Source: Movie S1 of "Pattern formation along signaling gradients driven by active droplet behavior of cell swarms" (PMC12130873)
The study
The authors film Dictyostelium populations feeding on lawns of Klebsiella bacteria, using macrophotography and light sheet microscopy, and combine this with a physical model, to ask how cells in a moving population respond to a nutritional gradient. Dictyostelium cells feed on bacteria while undifferentiated; starved cells enter development, in which they aggregate by chemotaxis toward cAMP.

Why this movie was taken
It is part of the basic description of whole colonies and includes a test of cAMP signalling. Top panel (WT): wild type. Bottom panel (ACA KO): acaA- cells, lacking the adenylyl cyclase that makes cAMP during starvation. A concentrated drop of cells was seeded on a bacterial lawn on agar. Images are from a USB microscope, with no fluorescent marker; brightness and colour come from illumination and reflection. The ring at the colony edge, bordering the bacteria, is called the feeding front. The printed clock runs from 0.264 to 46.926 h over 160 frames, on average about 18 min apart. Scale bar 2 mm.

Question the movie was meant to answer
How do the colony and the arrangement of its cells change over about two days on bacteria, and does this depend on cAMP signalling?

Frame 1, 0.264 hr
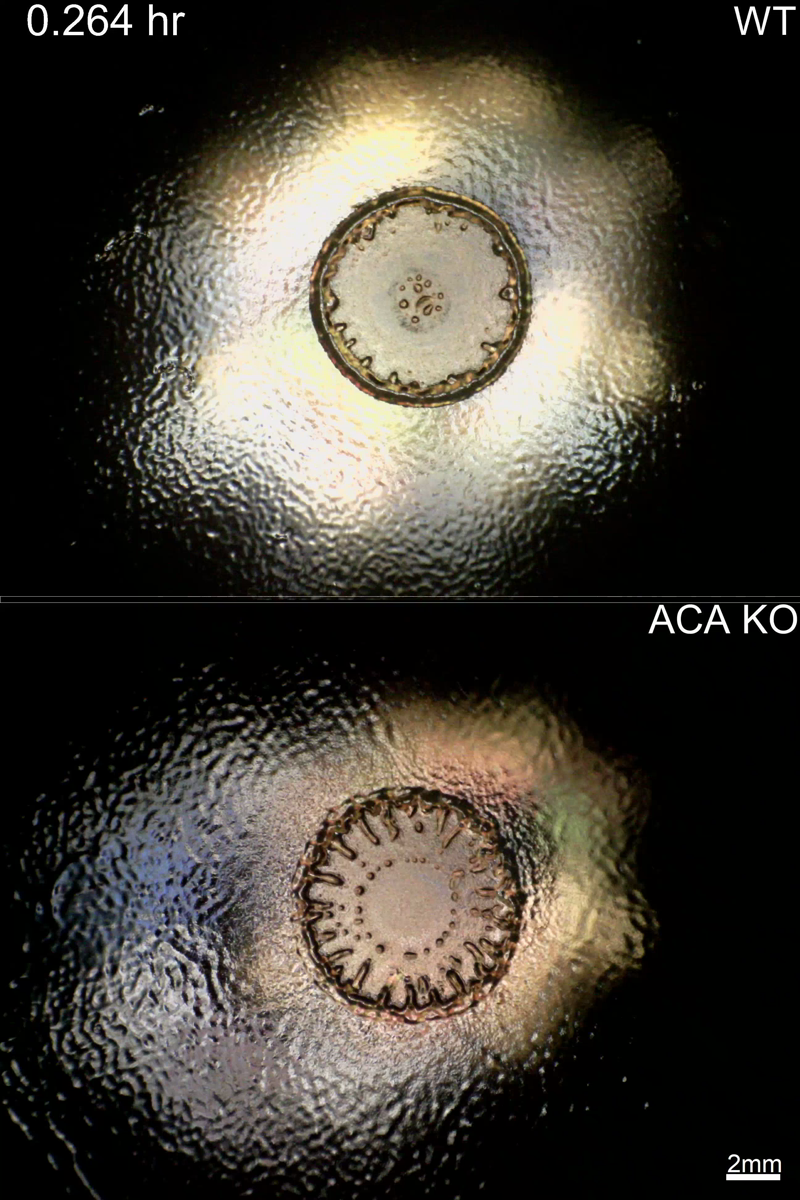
Each colony is a population of Dictyostelium amoebae eating its way outward through a Klebsiella lawn. Cells at the rim engulf bacteria, grow and divide. Because they strip the lawn as they go, they create a nutritional gradient, with food outside and almost none behind. Cells left inside should starve; in wild type, starvation normally induces adenylyl cyclase A, whose cAMP pulses relay between cells and draw them into aggregates. The acaA- colony lacks that enzyme, so it tests whether any pattern needs this relay.

Both colonies are already established, about 8 mm across, so the clock probably starts after a period of feeding. Inside each, the textured lawn has given way to smooth, cleared agar, bounded by a thick feeding front where cells are presumably densest. In wild type the front is a nearly even band, with short clumps projecting from its inner side and about ten small mounds at the centre, perhaps remnants of the original drop or early aggregates. The acaA- front carries longer, radial, inward-pointing fingers, with dot-like clumps ringing a clearer centre. Cells therefore gather into clumps even without ACA, which suggests that clumping alone is not evidence of cAMP aggregation; one frame cannot show how the clumps form.

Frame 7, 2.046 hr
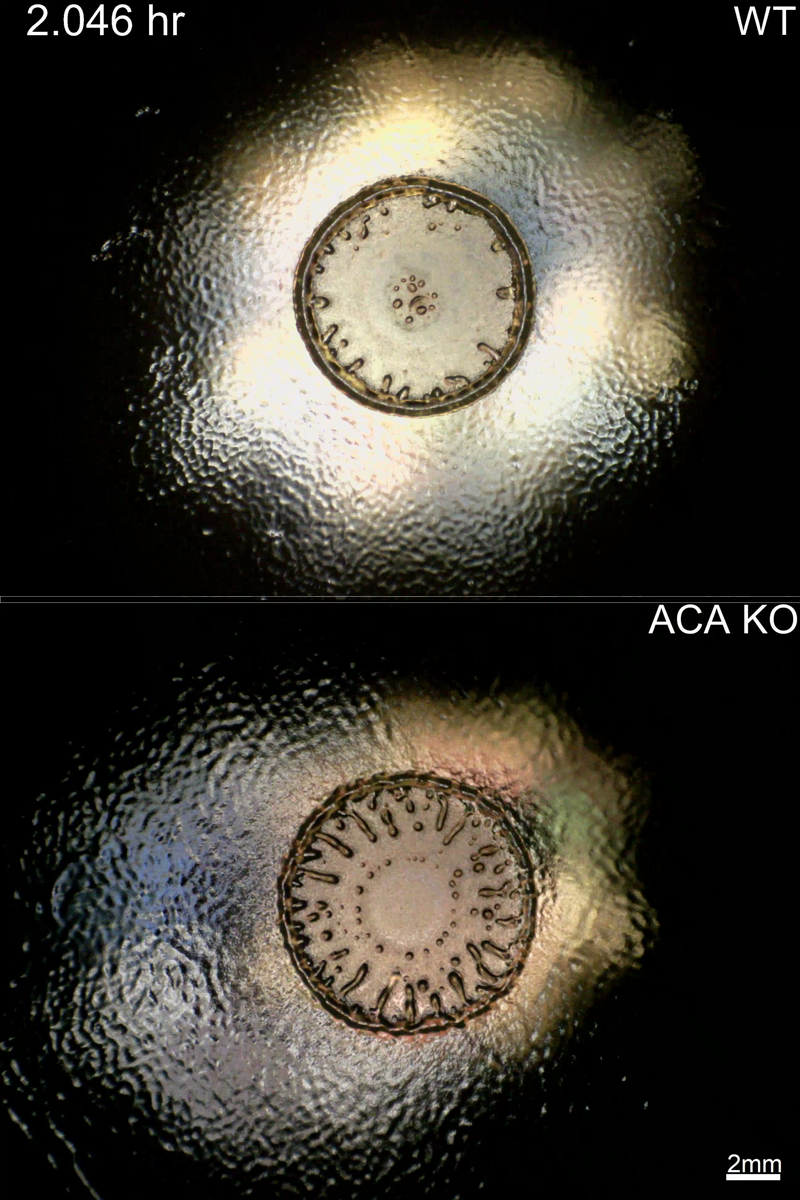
Both feeding fronts are advancing into fresh bacteria and leaving clumps of their own cells behind. The wild-type edge has moved out about 0.35 mm and the acaA- edge somewhat further (0.5–0.6 mm), so expansion does not need ACA. That is roughly 3–5 µm/min, within the range of a crawling amoeba, so cells in the front probably migrate outward steadily as they deplete the food beneath them.

The inner structures stay put: the wild-type central mounds and the acaA- ring of dots hold their positions as the front recedes from them. Several acaA- fingers have separated into rods and dots in the cleared zone, and some wild-type clumps now stand apart too. The fingers therefore look like cells shed from the rear, rather than streams moving inward. One likely reason is proliferation: with a typical doubling time of 3–4 hours on bacteria, the front would gain cells faster than its circumference lengthens (about 10% here), and the surplus would drop out and lose contact with food.

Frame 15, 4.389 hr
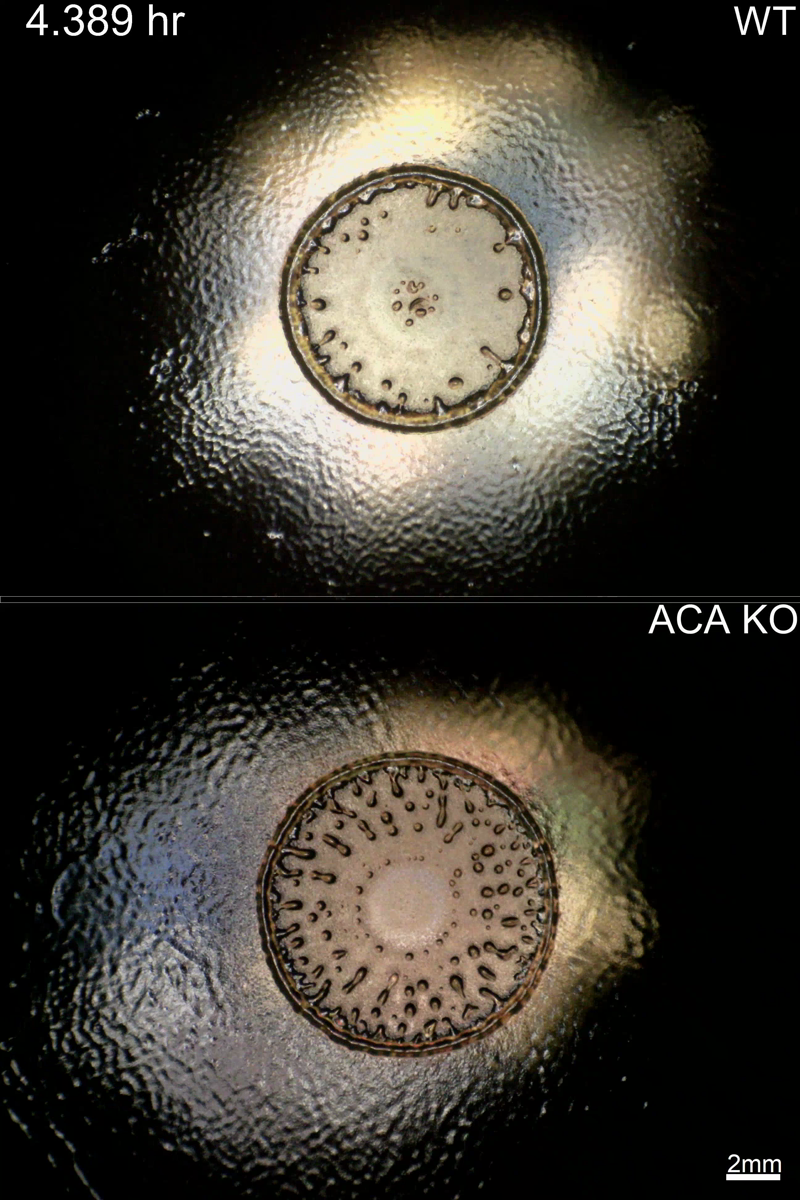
Both feeding fronts keep gaining cells and shedding the surplus, and the wild type now shows the cycle clearly. Its band first widens, with a fairly smooth rear between clumps, then from about 3.5 h the rear becomes scalloped and new short projections form. This fits proliferation overfilling the band until its trailing edge becomes unstable, though local loss of food could also trigger the break-up.

Older projections are pinched off as the front moves on. Several wild-type fingers become isolated, rounded clumps where their tips already lay, and many acaA- fingers shorten or split into rods and dots while new projections form behind the front. Rounding suggests that cell–cell cohesion pulls each shed group into a compact mound, like surface tension in a droplet; since it happens without ACA, it probably does not need the cAMP relay.

The wild-type edge advances about 0.5 mm (roughly 4 µm/min) and the acaA- edge about 0.8 mm (6 µm/min). With one colony each, that difference could reflect lawn or seeding conditions rather than genotype.

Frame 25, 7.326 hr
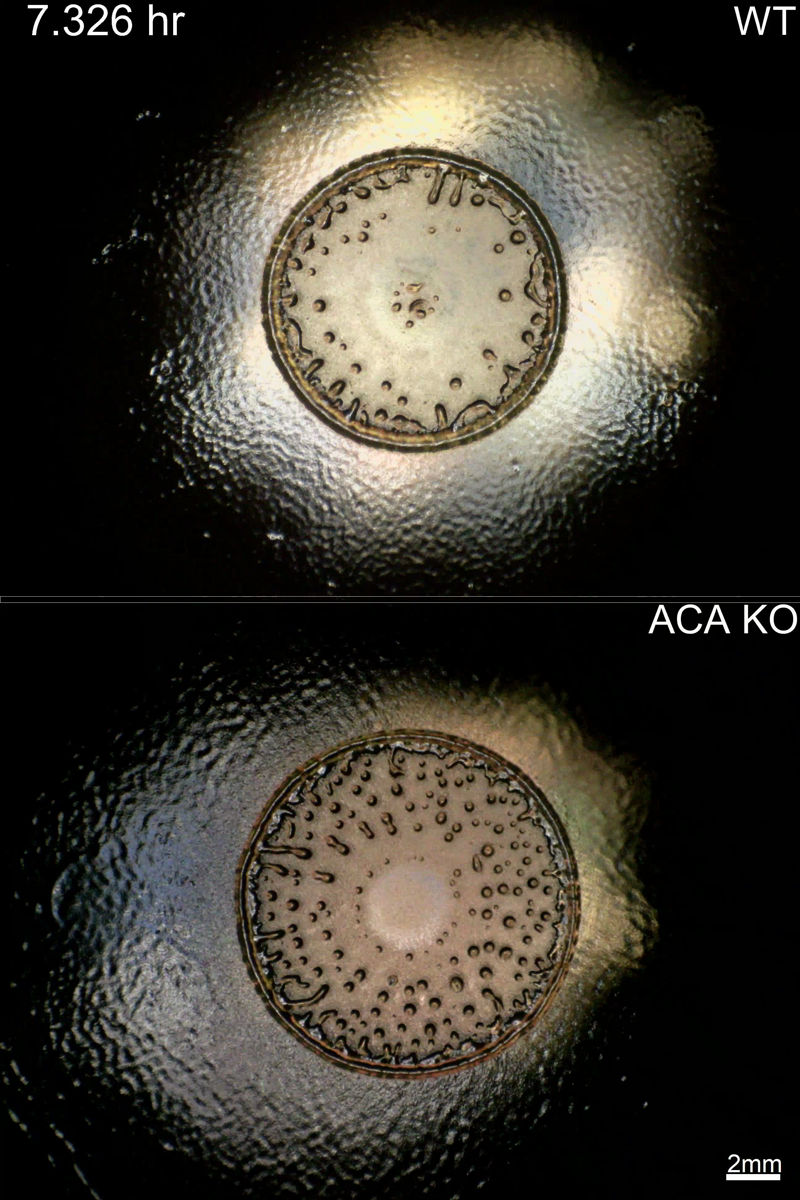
The feeding fronts keep shedding surplus cells, and the wild-type fingers now show how. The pair at its upper edge lengthens while the inner tips stay almost fixed, so they grow at the end attached to the retreating front. This strengthens the view that cells are left behind rather than streaming inward. Other projections detach: the finger on the lower right separates by about 5.8 h and then rounds up. By 7.3 h, longer arcs of the wild-type rear are also bowing away from the band, suggesting that whole stretches can lose contact with the front before cohesion gathers them into clumps.

In acaA-, most older rods have shortened into spaced, stationary mounds, again showing that compaction does not require ACA. The edges advance about 0.7 mm in wild type and 0.8 mm in acaA- (roughly 4 and 4.5 µm/min). The speed difference has narrowed, but acaA- still leads; one colony of each cannot say whether genotype is the reason. No shed wild-type mounds draw together, so large-scale cAMP aggregation is not evident; at the colony centre a pair of touching mounds has fused, which cohesion alone could explain.

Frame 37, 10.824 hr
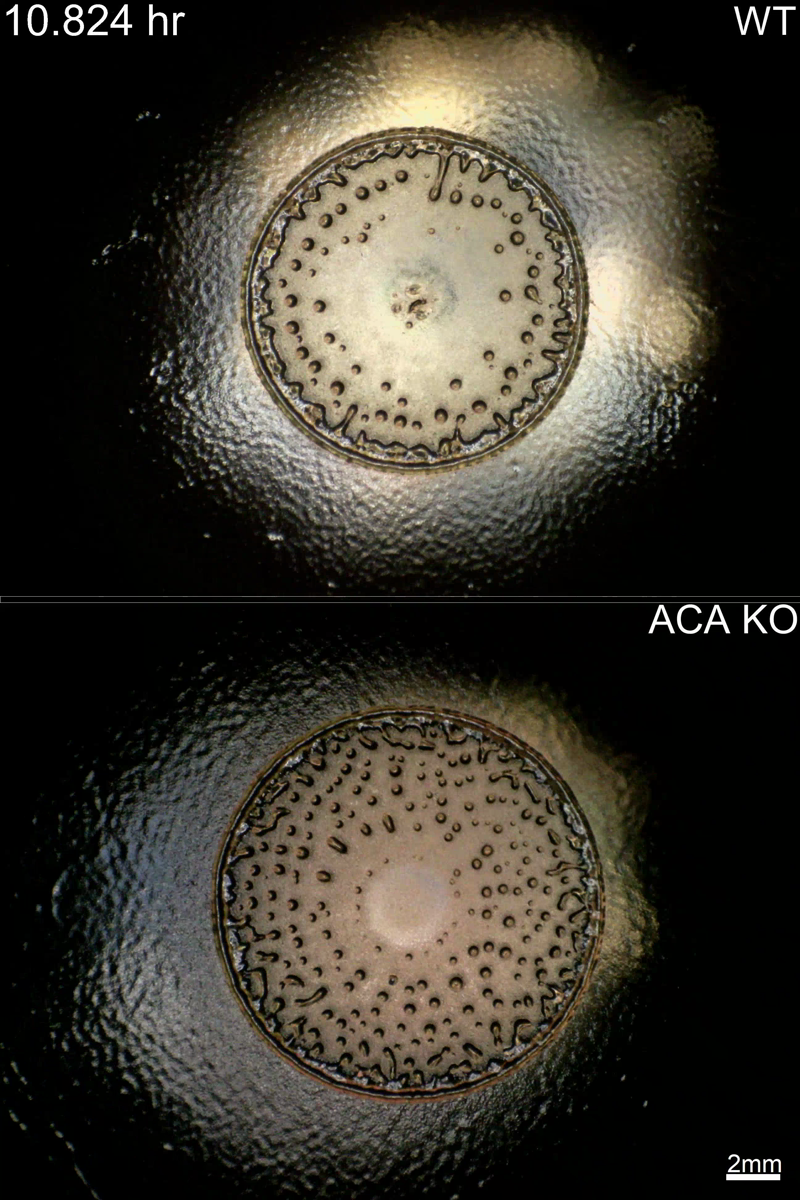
The wild-type front has completed a round of shedding almost all the way around the colony, and cohesion has turned the shed cells into a ring of mounds. The arcs that were bowing off the band at 7.3 h neck and break up over about two hours. One on the right closes into a loop and shrinks to a teardrop, and the lower arch parts last, near 9.5 h. Their rounded, fairly regularly spaced remnants resemble a cohesive strip beading into droplets. One of the paired upper fingers also pinches off, while the other stays tethered and lengthens.

From about 8.5 h the band's rear is scalloped again, roughly 5 h after the earlier scalloping. Proliferation refilling the band could set this rhythm, though two rounds are thin evidence.

The acaA- front sheds less synchronously, adding rods and mounds outside older stationary ones. Both edges advance 0.8–0.9 mm (near 4 µm/min), acaA- again slightly further.

The shed wild-type mounds still do not converge, but the oldest cells are changing. From about 9 h the mounds at the colony centre turn mottled, and by 10.8 h a small dense knob has formed between them, perhaps the first sign that long-starved cells are entering development.

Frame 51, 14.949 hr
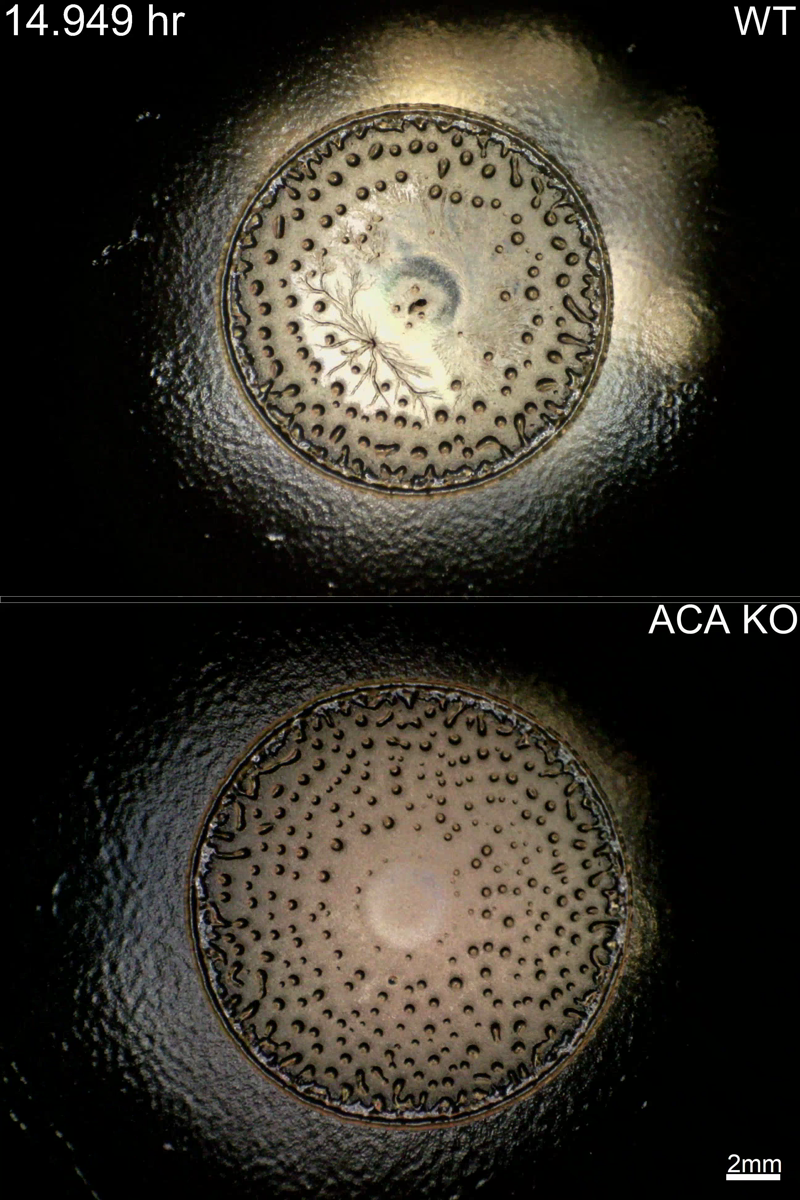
Starved wild-type cells in the interior have now begun classic aggregation, and acaA- cells have not. It begins among the mounds at the colony centre: from about 11.5 h fine streams run out of and between them into one dense body, which is compact by 13 h. Dispersed cells follow. Faint texture appears between the central mounds and the inner ring near 13.5 h, by 14.1 h branched streams about 3 mm long converge on one point, and by 14.9 h they are more sharply drawn while new texture appears elsewhere around the centre. Such sudden, long-range convergence is what cAMP relay produces. The order, centre first, fits cells responding where they have been foodless longest.

The agar I called cleared must therefore hold a thin layer of dispersed cells. These stream past the shed mounds, which stay in place, so the two kinds of cell group behave differently: mounds form without ACA, while streams are seen only in wild type.

At the front, wild type sheds another ring of mounds and rods around 13–14 h, compatible with the roughly 5 h rhythm. Both edges advance 0.8–0.9 mm, so feeding-front migration continues regardless of aggregation behind it.

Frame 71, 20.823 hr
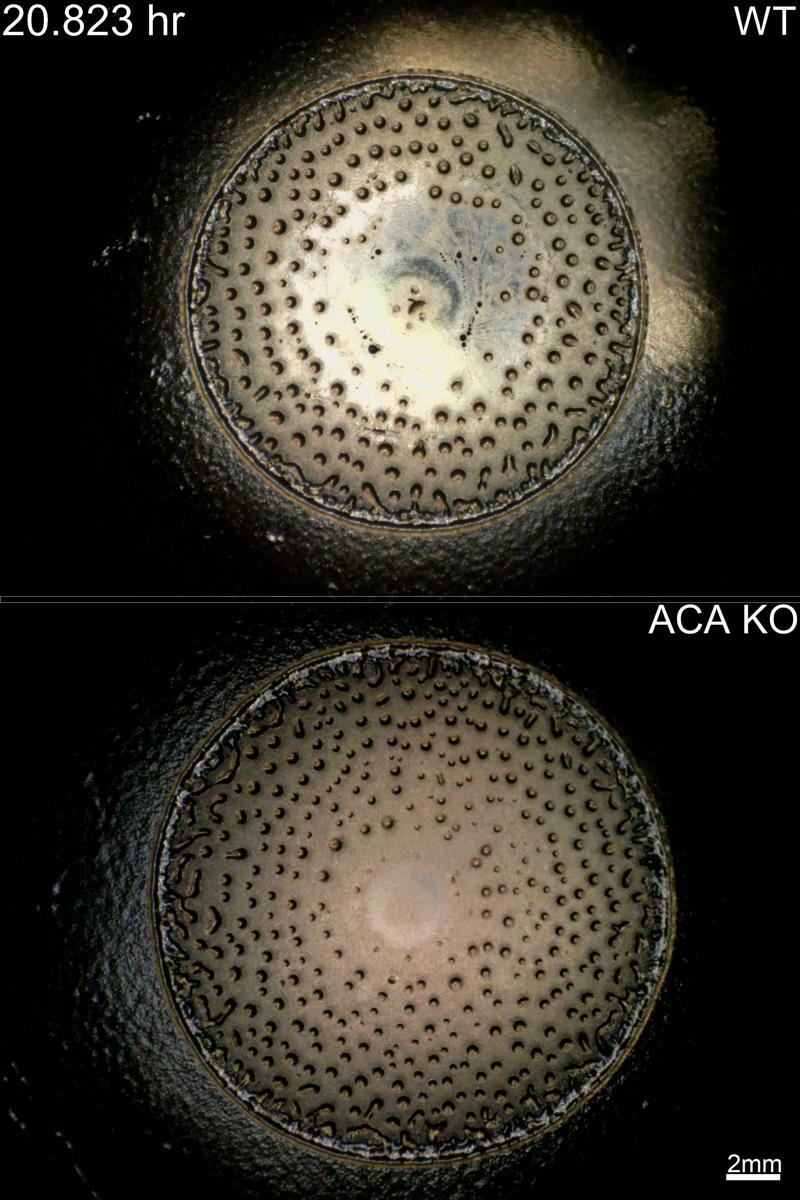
Wild-type cells in the starved centre complete aggregation, while the acaA- interior forms no streams. By about 15.2 h a second territory converges on its own centre across from the first, and a third, smaller one has formed an aggregate by 16 h, so several cAMP sources probably share the field. Streams thicken and drain inward until about 18 h, then break into rows of small, dense aggregates instead of merging into one. In other Dictyostelium work, the secreted counting factor limits group size by regulating cell–cell adhesion and motility (PMC3341216), which may apply here.

The shed mounds beside these streams barely move, so they seem not to join this relay, perhaps because their cells are less starved or are held by cohesion. By 20.8 h faint new streaks near the inner mound rings, clearest on the lower side, hint that aggregation competence is spreading outward to more recently starved cells.

Both fronts still shed mounds while advancing, about 1.2–1.3 mm in wild type and 1.4 mm in acaA- (roughly 3.5–4 µm/min), so feeding migration carries on with or without aggregation behind it.

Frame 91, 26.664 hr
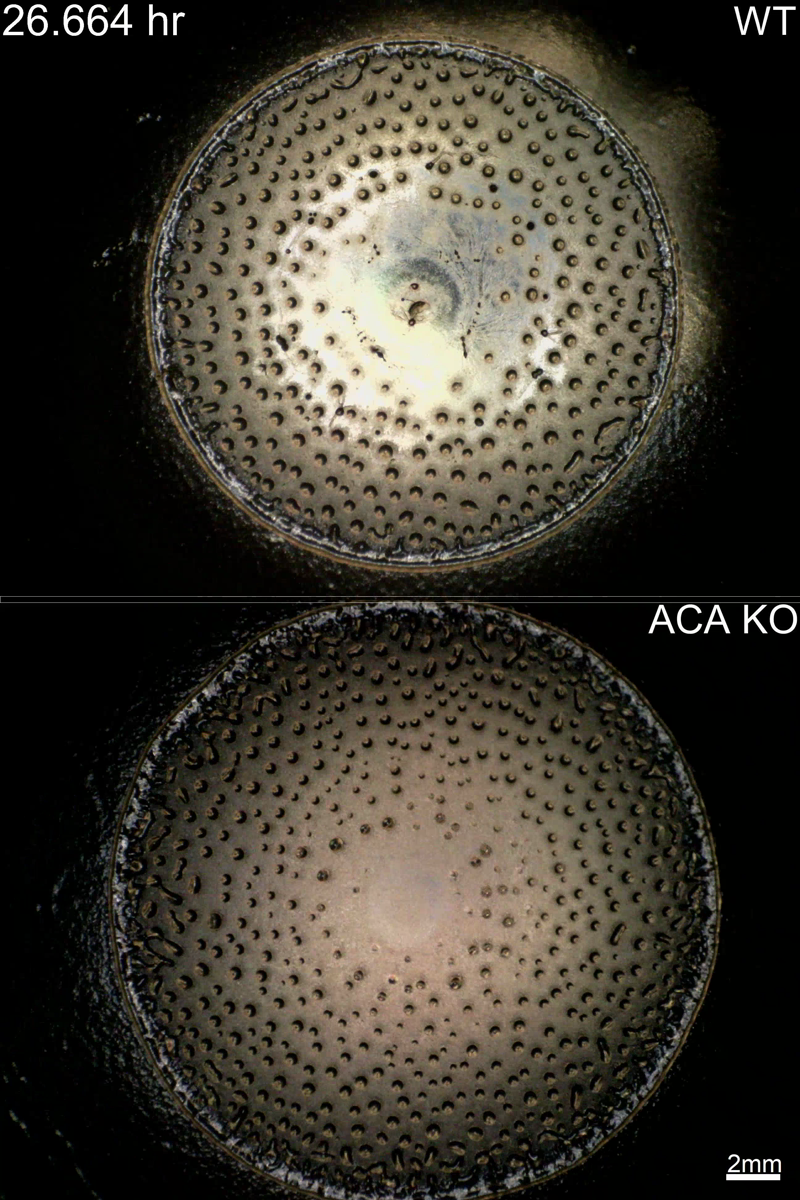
Aggregation competence has spread outward in wild type, confirming the earlier hint. Streams sharpen among the inner mound rings, first on the lower side near 21.4 h, then around most of the ring by about 23 h. They lie about 5 mm from the centre, ground the front crossed near 4–5 h, a lag of roughly 17 h. Many run circumferentially, as expected if only an annulus of dispersed cells is competent. Separate stretches drain within 2–4 h into dense aggregates, probably around several cAMP sources, while neighbouring shed mounds stay put.

Further in, the first aggregates go on developing. They lengthen from about 22 h, and by 24–26 h several are small round heads on thin threads, probably fruiting bodies lying at an angle to the view. At the centre, from about 26 h, leftover mounds break into short streams that feed a new dense body, so mounds too can join aggregation.

The acaA- interior still forms no streams. Its innermost mounds become mottled and lose their relief, so starved groups may be flattening or loosening; surface texture alone cannot settle this.

Both fronts keep shedding and advance about 1.3 mm (wild type) and 1.6 mm (acaA-).

